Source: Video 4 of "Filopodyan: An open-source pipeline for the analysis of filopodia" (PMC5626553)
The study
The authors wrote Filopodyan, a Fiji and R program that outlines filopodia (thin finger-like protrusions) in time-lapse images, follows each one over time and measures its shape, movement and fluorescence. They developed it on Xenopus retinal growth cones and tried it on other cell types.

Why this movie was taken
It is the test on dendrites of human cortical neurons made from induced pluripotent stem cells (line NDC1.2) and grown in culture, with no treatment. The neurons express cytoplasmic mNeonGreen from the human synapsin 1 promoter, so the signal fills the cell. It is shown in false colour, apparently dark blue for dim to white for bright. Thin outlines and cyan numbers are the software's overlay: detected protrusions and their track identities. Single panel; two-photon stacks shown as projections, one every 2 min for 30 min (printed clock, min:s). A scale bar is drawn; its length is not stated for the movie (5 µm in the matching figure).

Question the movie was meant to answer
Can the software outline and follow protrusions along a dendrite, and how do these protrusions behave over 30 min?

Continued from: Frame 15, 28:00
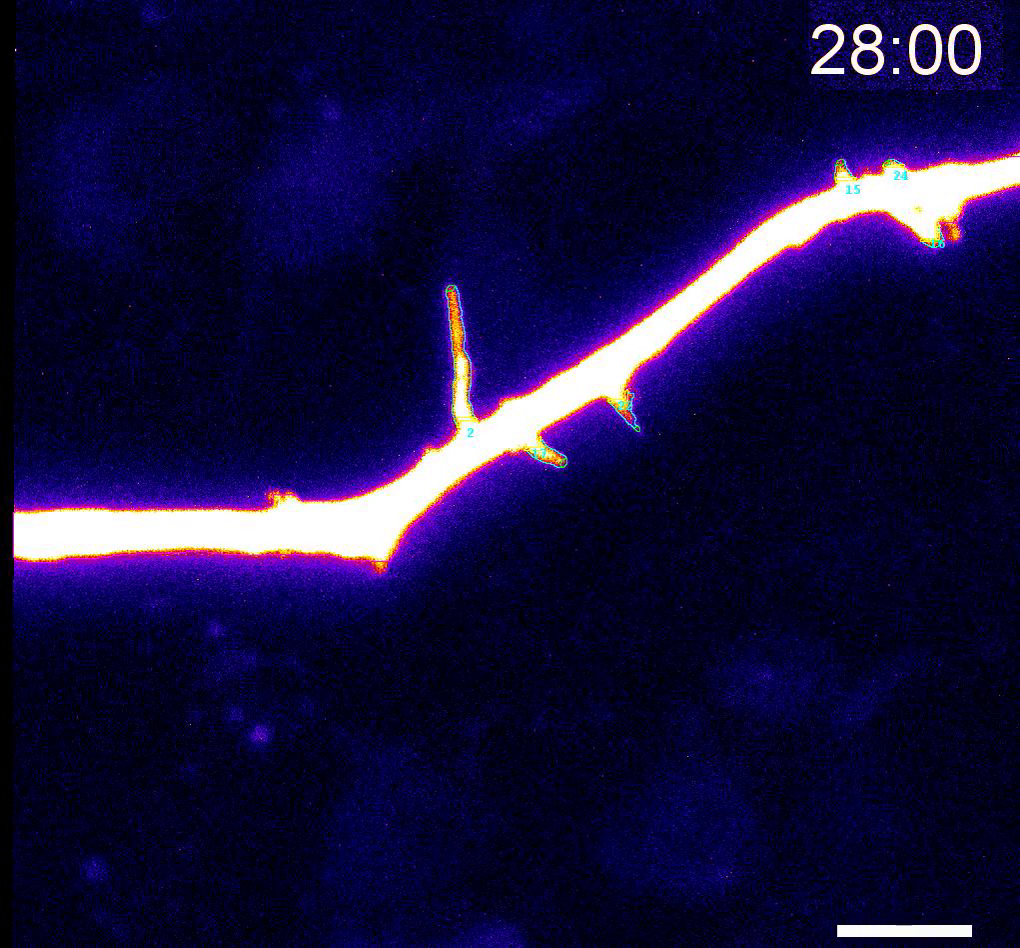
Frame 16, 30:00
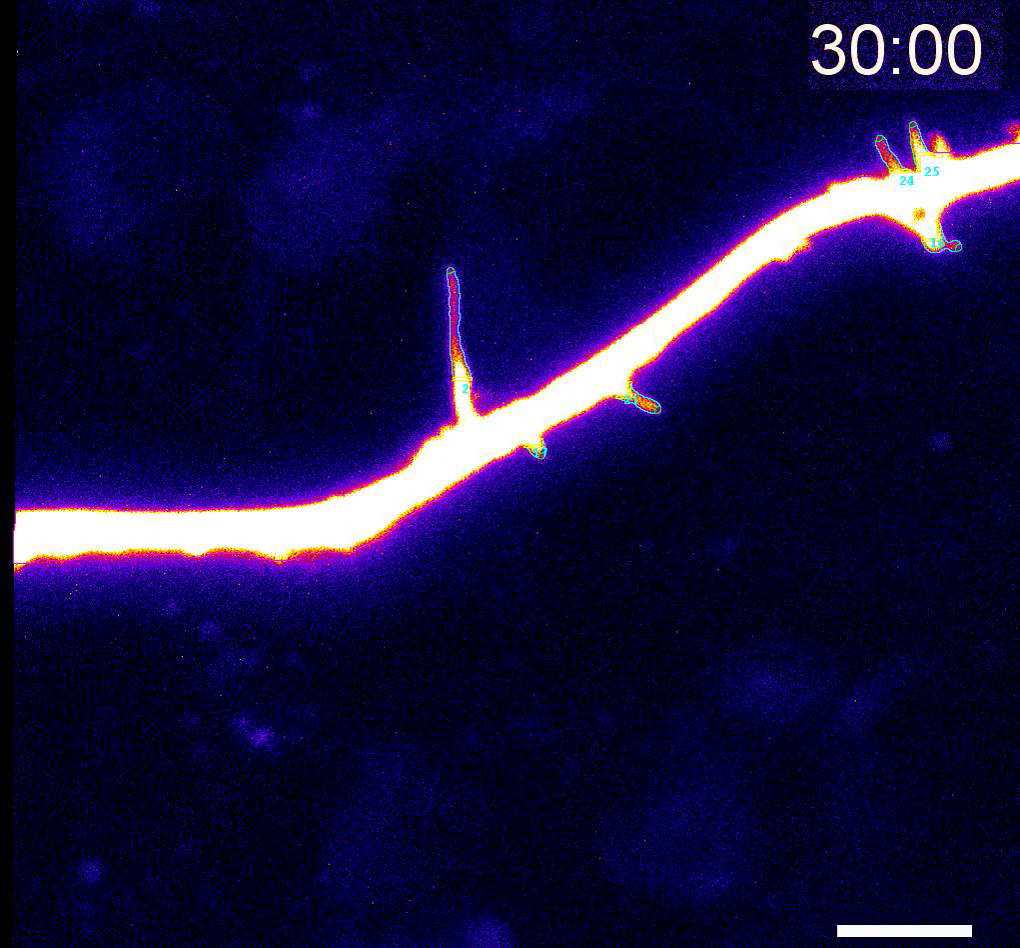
The dendrite ends the recording still turning over its protrusions, with outgrowth now strongest at the upper bend. There track 24 grows from a low bump into a finger, track 25 and a stub appear beside it, and track 15 withdraws. Across the shaft, the wedge at track 16 narrows to a stalk with a sideways tip, probably as its actin becomes more focused. Near mid-shaft, the ragged finger smooths, thickens and swings, while track 17 shrinks to a stub. The triangular bulge at the lower bend flattens, so if it marked an actin patch, no filopodium followed.

Track 2 lengthens by only about 0.1 scale bars. Its distal half thins and dims while mNeonGreen fills a broader base, so tip extension and cytoplasmic filling are partly uncoupled. The software again counts a filled base as shaft, as it did at 00:00, 02:00 and 20:00, here leaving out roughly 0.4 scale bars and so understating its length. Track 2 persists throughout, without a lasting spine head, while most others last minutes; whether it has made a contact cannot be seen here.

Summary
A dendrite of an immature human neuron keeps much the same course while its membrane repeatedly sends out and withdraws small protrusions and bulges locally where they arise. In other neurons, actin assembly drives dendritic filopodia outward, while disassembly and myosin-driven retrograde flow pull them back; their actin is branched and of mixed polarity, not tightly bundled (PMC9998662). Here mNeonGreen shows cytoplasm, so actin's role is inferred.

Track 2 grows from about 0.4 scale bars at 00:00 to more than 0.9 by 04:00, drops to about 0.75 at 06:00 and recovers to about one by 08:00. It then mostly holds, except for a lengthening to about 1.3–1.4 by 14:00 that is lost by 16:00, and ends slightly longer at 30:00. A patch of cytoplasm near its tip stays put from 08:00 to 12:00, then spreads and re-forms elsewhere, and no lasting spine head forms.

Most other protrusions last minutes. Track 5 and the trunk near track 6 peak around 16:00; the trunk has collapsed by 18:00 and track 5 is a stub by 20:00. A new burst at 22:00–24:00, mostly opposite track 2, largely collapses by 28:00, and fresh fingers rise near the upper bend by 30:00. Neighbouring protrusions often change in opposite directions, which suggests mainly local control.

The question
The movie answers the question partly. It clearly shows protrusions growing, bending, shrinking and restarting: compare 00:00, 08:00, 16:00, 24:00 and 30:00. One long protrusion persists amid rapid turnover.

The software follows track 2 throughout and outlines slender fingers such as track 5 at 16:00 well. It leaves several visible stubs and spikes unoutlined at 00:00 and 16:00. It assigns track 2's filled base to the shaft at 00:00, 02:00, 20:00 and 30:00, so its length would jump when cytoplasm, not the tip, moves. It also divides one trunk at 16:00 among tracks 6, 9 and 11. Track numbers therefore cannot be read as a census. Two-minute steps can also hide births, deaths and identity swaps, and the overlay alone gives no measure of accuracy without manual tracing of the same protrusions.

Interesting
Cytoplasm moves within track 2 without matching its length: a swelling is mid-stalk at 20:00, mostly dispersed at 22:00, a patch sits near the tip at 24:00, and the base is full at 30:00. The later patch need not be the same swelling. This could reflect membrane tension, actin remodelling or transported cargo. I am confident of the redistribution, but not its cause. Faster imaging with actin, membrane and organelle markers would test it.

Filling does not predict survival. The broad wedge beside track 2 at 08:00 is gone by 10:00, and the thick trunk near track 6 at 16:00 is a slender spike on a low mound by 18:00. Stabilisation may need microtubules or adhesion instead. I am moderately sure, from few examples; imaging microtubule plus ends and adhesion proteins would help.

Some stretches seem repeatedly active, especially the swollen region near the upper bend and the mid-shaft opposite track 2, where the shaft bulges to about twice its width at 14:00. They may hold lasting actin-nucleating or signalling patches; in other neurons, actin patches on the dendrite usually precede filopodia (PMC4381785). Confidence is low to moderate, because chance clustering is possible. Longer recordings, mapped against shuffled positions and nucleator markers, would test this.

